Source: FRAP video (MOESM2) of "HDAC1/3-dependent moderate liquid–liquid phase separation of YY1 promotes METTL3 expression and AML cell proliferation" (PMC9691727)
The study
The authors ask how YY1 controls the gene METTL3 in leukaemia cells, and whether the physical state of YY1 and its contact with histone deacetylases matter for this.

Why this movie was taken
It belongs to the test-tube tests of purified YY1. There are no cells. YY1 fused to EGFP (green) was made in E. coli, purified, concentrated and mixed with NaCl and the crowding agent PEG 8000 in a glass-bottomed dish. Green shows where EGFP-YY1 is, and a bleached area loses its green signal. The method is to bleach a region with a 488-nm laser until almost no fluorescence is left, then keep recording on a confocal microscope. It is a single panel. A dashed box surrounds one droplet, presumably the one chosen for bleaching; the paper does not explain the box. The printed clock runs from 0 to 7 min 57 s over 109 frames (about 4.4 s apart on average). Scale bar 10 µm.

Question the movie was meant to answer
What happens to the fluorescence of an EGFP-YY1 droplet after it is bleached, and over what time?

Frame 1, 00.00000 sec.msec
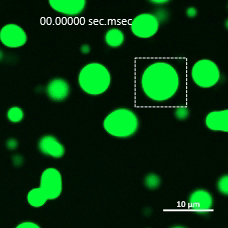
Purified EGFP-YY1 has separated from solution into a protein-rich phase and a dilute phase: EGFP is intense inside the droplets and almost absent between them. YY1 is a zinc-finger transcription factor with long disordered stretches, and in other work its histidine-rich region supports condensation. Many weak, reversible contacts probably hold the molecules together here, while PEG 8000 promotes condensation by crowding and salt tunes the charge interactions. With no cells, DNA or HDACs present, this tests what the fusion protein can do alone, with PEG's help.

Most in-focus droplets are round, as expected when surface tension shapes a liquid. Others are joined into lobed or peanut-like bodies, which suggests coalescence, either slow or arrested; one frame cannot say which. Fainter, blurred droplets probably lie outside the focal plane rather than holding less YY1.

The boxed droplet, about 7 µm across, is as bright as its neighbours, so it has not been bleached yet. Bleaching will destroy EGFP's fluorescence without removing YY1, so any return must come from unbleached molecules moving in, either from the rest of the droplet or through the sparse dilute phase. The flat interiors look saturated, so internal unevenness or small losses could be hidden.

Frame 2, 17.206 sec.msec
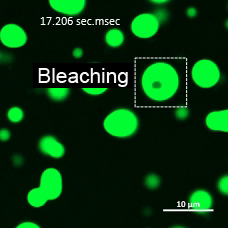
The laser has destroyed EGFP fluorescence in a small patch inside the boxed droplet, about 2 µm across and off-centre, while the YY1 molecules themselves should remain there. The droplet keeps its size and round outline, so the condensate has not been visibly disrupted. Because only a small part is bleached, a large store of fluorescent YY1 surrounds the spot, and recovery will mainly report mixing within the droplet rather than exchange with the dilute phase.

The spot is still distinct, so mixing has not yet erased it, but the time since the pulse is unknown and saturation could hide a shallow dim halo. The spot is far from dark: its core keeps about half the display maximum, from incomplete bleaching, early refilling or light from above and below.

Two small, blurred droplets each appear to have drifted about 2 µm, probably suspended in the fluid, whereas large ones stayed put, perhaps settled on the glass. The large lobed body has rounded slightly: its notches softened and its neck widened from about 3.35 to 3.5 µm in 17 s, so its lobes are probably flowing together, though slowly.

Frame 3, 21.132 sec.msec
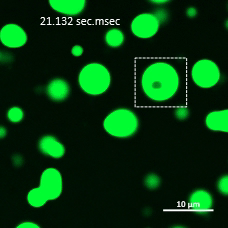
YY1 inside the boxed droplet has barely mixed in the roughly 4 s since the last frame: the bleached spot keeps its size, darkness and fairly sharp edge. Fluorescent YY1 lies less than 1 µm from the spot's centre, so in a freely flowing droplet diffusion should have blurred it by now. Each molecule is probably held by many contacts that must break before it can move, in a dense, viscous or partly gelled network. The spot itself is not saturated, so a sizeable refill would show. Slow recovery and no recovery still look alike this early, and bleaching that ran on into the interval could mask a little return.

One small droplet above the boxed one's unbleached neighbour drifted about 0.4 µm and became brighter and sharper. It probably moved into the focal plane rather than gaining YY1, which supports the earlier reading of faint droplets. The lobed bodies have not rounded further.

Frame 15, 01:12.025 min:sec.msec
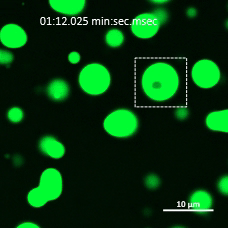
YY1 inside the boxed droplet is mixing slowly. About 51 s later the bleached spot keeps its place, its width of nearly 2 µm and a distinct edge, but has regained about a quarter of its visible deficit. The saturated surroundings may be brighter than they look, so the true recovered fraction may be smaller. The gain was quickest in the first 15 s, as expected when the gradient is steepest, though EGFP returning from a reversible dark state, a process of seconds in other work (PMC4169462), could add to it. If diffusion alone refilled a spot this size with a half-time above 50 s, YY1 would be moving at no more than a few thousandths of a µm²/s. That favours long-lived contacts in a very viscous network.

The network can still flow: the large lobed body's neck has widened from about 3.5 to 3.7 µm since 21 s, so its lobes are slowly coalescing.

Small droplets outside still move freely. The one drifting toward the boxed droplet's unbleached neighbour travelled about 1.5 µm, then stopped near 40 s without touching it, perhaps on reaching the glass. A small bright body now overlaps a blurred droplet, probably a droplet arriving in focus above or below it; fusion is not visible.

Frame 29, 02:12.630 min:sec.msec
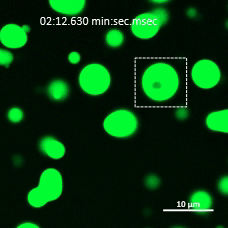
YY1 inside the boxed droplet is still mixing slowly. Another minute has raised the regained share of the spot's visible deficit from about a quarter to about a third, and the spot keeps its place, its width of a little under 2 µm and a visible edge. With refill less than half complete, diffusion would be below about 0.002 µm²/s, although the saturated surroundings prevent measuring the true fraction. A small mobile pool of YY1 in an otherwise long-lived network, or uniformly slow exchange throughout, could both explain this.

A small droplet, about 1.5 µm across, came into view near a large one at the field's edge, faded as it probably drifted out of focus, then returned (or a similar one did) and met the large droplet's rim by about 2:01. It remains a separate bump some 12 s later. If they truly touch rather than overlap in depth, they have stuck faster than they can merge. The bright body over the blurred droplet also remains distinct after a minute. The large lobed body keeps rounding, its neck now about 3.85 µm, so coalescence is slow rather than arrested.

The blurred partner of the droplet beside the clock is brightening, while blurred droplets elsewhere are dimming. A slowly shifting focal plane can explain both, so fusion of that pair is not shown.

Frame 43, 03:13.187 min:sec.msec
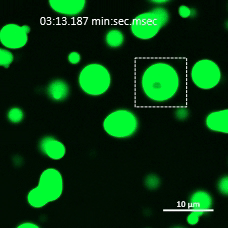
YY1 inside the boxed droplet keeps creeping back into the bleached spot. About three minutes after bleaching, the spot has regained about half of its visible deficit; it keeps its place and is about 1.8 µm wide. Since the saturated surroundings may hide a larger deficit, the true refill is probably below half, which would put diffusion near or below 0.001 µm²/s. Contacts between molecules probably break only rarely.

Outside, small droplets still travel and meet others. A linked cluster of two droplets, each about 2 µm across, and a smaller third came into view at the field's edge by about 2:18 and drifted together toward the droplet at the scale bar. By 2:52 one lay just below that droplet, joined to fainter material between them, probably its partner, and 20 s later the waist between them has widened only slightly, from about 1.6 to 1.75 µm.

A small two-lobed body settled beside a blurred droplet by about 2:40 and has since become more compact, its length-to-width ratio falling from about 1.3 to 1.2 without moving, which suggests fusion, although turning could contribute. The bump on the large droplet's rim has lasted over a minute and the large lobed body has rounded a little more, so capillary flow looks slow rather than arrested.

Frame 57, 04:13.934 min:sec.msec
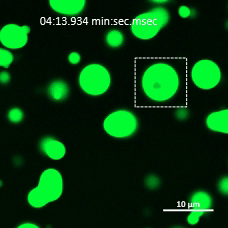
YY1 keeps seeping back into the bleached spot without erasing it. Over this minute the regained share of its visible deficit has risen from about half to about 60%, and the spot has narrowed slightly, to about 1.5–1.6 µm, while its centre has stayed put. Refilling from the rim inward would do this, as expected when unbleached YY1 diffuses in from the surrounding droplet, but a uniform brightening that pushes the edge into saturation would look the same. Continued gain four minutes after bleaching suggests at least some YY1 is slowly mobile and makes a fast dark-state recovery of EGFP less likely to explain it all. Whether the rest is immobile or just slower remains open.

Shapes are relaxing over minutes too. The waist of the small pair below the scale-bar droplet has widened from about 1.75 to 2.05 µm, almost the width of the droplet itself, and the small body that settled near 2:40 is now nearly round. The rim bump on the large droplet still protrudes, and the large lobed body's neck is unchanged at just under 4 µm, close to the width of its smaller lobe.

A new droplet came into view at the field's edge by about 3:56, brightened and had nearly stopped by 4:10, probably by settling into focus.

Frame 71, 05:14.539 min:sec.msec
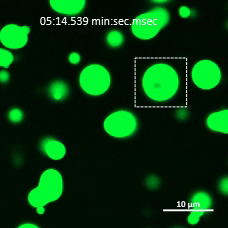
YY1 continues to mix only very slowly inside the boxed droplet: over this minute the bleached spot has become slightly fainter, still centred in the same place and about 1.5 µm wide, with roughly two-thirds of its visible deficit regained. The added gain is the smallest of any minute so far, which fits refilling that slows as the gradient flattens or as a limited mobile pool runs out. Because the surroundings are saturated, neither the remaining deficit nor an immobile fraction can be measured.

A clearer encounter occurs at the large lobed body. A droplet about 1.5 µm across came into view below it by about 4:21, travelled roughly 3 µm in half a minute and touched its lower lobe between about 4:53 and 4:57. It then stopped, joined by a bridge about 1.4 µm wide, and remains a distinct bump some 18 s later. Both are in sharp focus, so this is probably real contact rather than overlap in depth. The surfaces evidently join readily, but YY1 rearranges too slowly for surface tension to absorb the bump quickly.

The pair below the scale-bar droplet has lost its waist and become a smooth rod, so some attached bodies do fuse within a few minutes. The rim bump on the large droplet has changed little.

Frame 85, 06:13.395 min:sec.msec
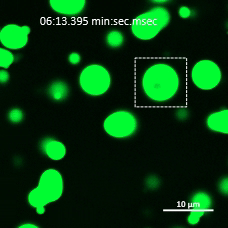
YY1 is still refilling the bleached spot at a crawl: over this minute the remaining dim patch has become a little fainter and less sharply bounded, and is now about 1.3 µm across at the same place in the droplet, with about three-quarters of its visible deficit regained. A gain this late, about six minutes after bleaching, favours a slowly mobile YY1 population over a small mobile pool that ran out early. Saturation around the spot still hides the true deficit, so a trapped fraction cannot be excluded.

No new contact is visible this minute. The droplet that joined the large lobed body just before 5:00 is still a distinct bump more than a minute later, its bridge perhaps slightly wider at about 1.6 µm. In other work, protein droplets 3 µm in radius fused with time constants from 0.03 to about 2 s (PMC8514506), so viscosity here is probably very high relative to surface tension, or the network has partly gelled. The rim bump on the large droplet also still protrudes, and the large lobed body's neck stays near 4 µm, which matches the slow mixing inside the boxed droplet.

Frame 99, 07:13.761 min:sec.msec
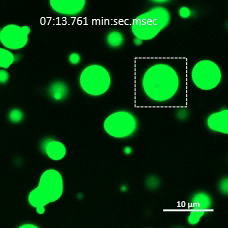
YY1 from the surrounding droplet has now almost refilled the bleached spot to the display maximum: about seven minutes after bleaching only a trace about 1 µm wide remains, at the same place, after a clear further gain this minute. Such sustained filling, with no plateau yet, favours YY1 that is mobile but held by slowly exchanging contacts. Near-disappearance is not proof of full recovery, because a spot approaching saturation loses visible contrast before its deficit is gone; the size of any immobile fraction therefore remains unknown.

Several small droplets arrive from suspension. Two below the oval droplet sharpen and brighten within 10–20 s, then blur and stop, as expected if they sink through the focal plane and rest on the glass just beneath it. Passing through focus, not changing YY1 content, therefore explains their brightness. Another drifts about 1.5 µm to the rim of the two-lobed droplet by about 7:06 and stays as a dim bump, although it may lie partly beneath that rim. The bumps on the large droplet's rim and on the large lobed body still protrude, so small attached droplets are absorbed only over many minutes, if at all, even though YY1 can mix.

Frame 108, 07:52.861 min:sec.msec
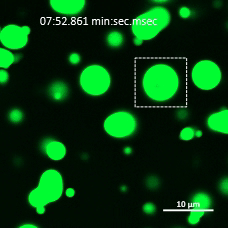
YY1 has nearly erased the bleached spot: only a trace about 0.7 µm wide is left, at the same place and a little fainter than 40 s ago. The steady filling over more than seven minutes shows that condensed YY1 can still move, but exchanges its contacts over minutes. The saturated surroundings rule out reading a half-time or a final recovered fraction, so how much YY1 is mobile stays unknown, and the refilling reports mixing within the droplet, not exchange with the dilute phase.

Newly visible suspended droplets, including a pair about 3 and 1.3 µm across, share a similar direction and move at roughly 0.2 µm/s. This suggests slow fluid flow rather than attraction to their neighbours. The pair sharpens and slows, probably while settling toward the glass, and its members stay separate. Another droplet stops about 0.6 µm short of the large lobed body. The small bumps on that body and on the large droplet's rim persist with little further rounding.

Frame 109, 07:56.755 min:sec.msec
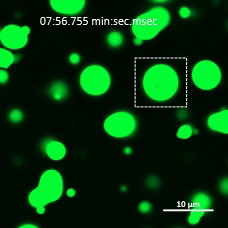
YY1 in the boxed droplet shows no measurable further mixing in these last 4 s, as expected for exchange over minutes: the faint trace stays in place, and its slight change is within frame-to-frame flicker. The movie therefore ends with the bleached spot refilled nearly to the display maximum after more than seven minutes. Condensed YY1 is mobile but very slow. Saturation still hides the final fraction, and a trapped pool of unknown size remains possible.

The suspended pair travels about 0.7 µm together, keeping its spacing, while the smaller member dims and a corner sharpens on the far side of the larger one. This looks like a linked cluster tumbling through focus, with surfaces that stick without merging. It is still moving at nearly 0.2 µm/s, so the earlier suggestion that it was settling was premature. The small droplet beside the large lobed body shifts slightly away, so it is not attached. The small bumps on that body and on the large droplet's rim persist.

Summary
Purified EGFP-YY1 condenses in salt and PEG into YY1-rich droplets, probably through many weak, reversible contacts. By 17 s, the laser had bleached a patch about 2 µm across in the 7 µm boxed droplet without disrupting it. The patch had regained about a quarter of its visible deficit at 1:12, half at 3:13 and three-quarters at 6:13, shrank to about 1.3 µm by then, and was only a faint trace by 7:57. Unbleached YY1 probably diffused in from the same droplet, slowed by long-lived contacts or high viscosity.

Small droplets drifted in and stuck to larger ones. Rounding was slow but visible: the large lobed body's neck widened from about 3.35 to 3.95 µm between 0 and 3:13, then nearly stopped, and a small pair below the scale-bar droplet lost its waist between 2:52 and 5:15. The bumps on the large droplet's rim and on the lobed body persisted. The droplet beside the clock and its blurred neighbour became a smooth capsule by 7:57, but there the neighbour came into focus, so fusion is uncertain. YY1 condensates therefore look like very viscous or partly gelled fluids that mix and fuse over minutes.

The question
The bleached patch regains its fluorescence slowly, becoming almost indistinguishable from the rest of the droplet after more than seven minutes. The frames at 1:12, 3:13, 6:13 and 7:57 show this progression, against the unbleached droplet at 0 s. The movie answers partly: recovery and its minutes-long timescale are clear, but the surroundings are clipped at the display maximum, so a true half-time, diffusion coefficient or final fraction cannot be measured. An immobile pool of unknown size could remain. Only part of the droplet was bleached, so this reports internal mixing, not exchange with the dilute phase. Recovery supports slow liquid-like mobility in vitro, but says nothing about METTL3 or HDACs in cells.

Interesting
1. Attached droplets differ in how far they merge: the pair below the scale-bar droplet became a smooth rod within about two and a half minutes, while the droplet that joined the lobed body at 4:53–4:57 still protrudes at 7:57. Capillary relaxation should be faster for small bodies, so ageing, a stiff surface, pinning to the glass or contact angles hidden in depth are possible. The difference is clear; the cause is uncertain. Tweezer-controlled fusion at different droplet ages, sizes and PEG concentrations would test it.

2. The focal plane probably shifted during the movie. The boxed and oval droplets' sections shrink by about 6 and 10%, the boxed droplet's nearest neighbour grows by about 13%, some small droplets soften while others sharpen, and three blurred, unbleached droplets lose about half their signal. Repeated imaging may also have bleached EGFP. Dimming would hide recovery rather than create it, but a focal shift could alter the patch. My confidence in the shift is fairly high. Timed z-stacks, unsaturated, on passivated glass would separate these.

3. A suspended cluster near the end travels together without merging, suggesting adhesion before coalescence. My confidence is low, because depth is unknown. Two-colour YY1 droplets imaged in three dimensions would show contact and any mixing.

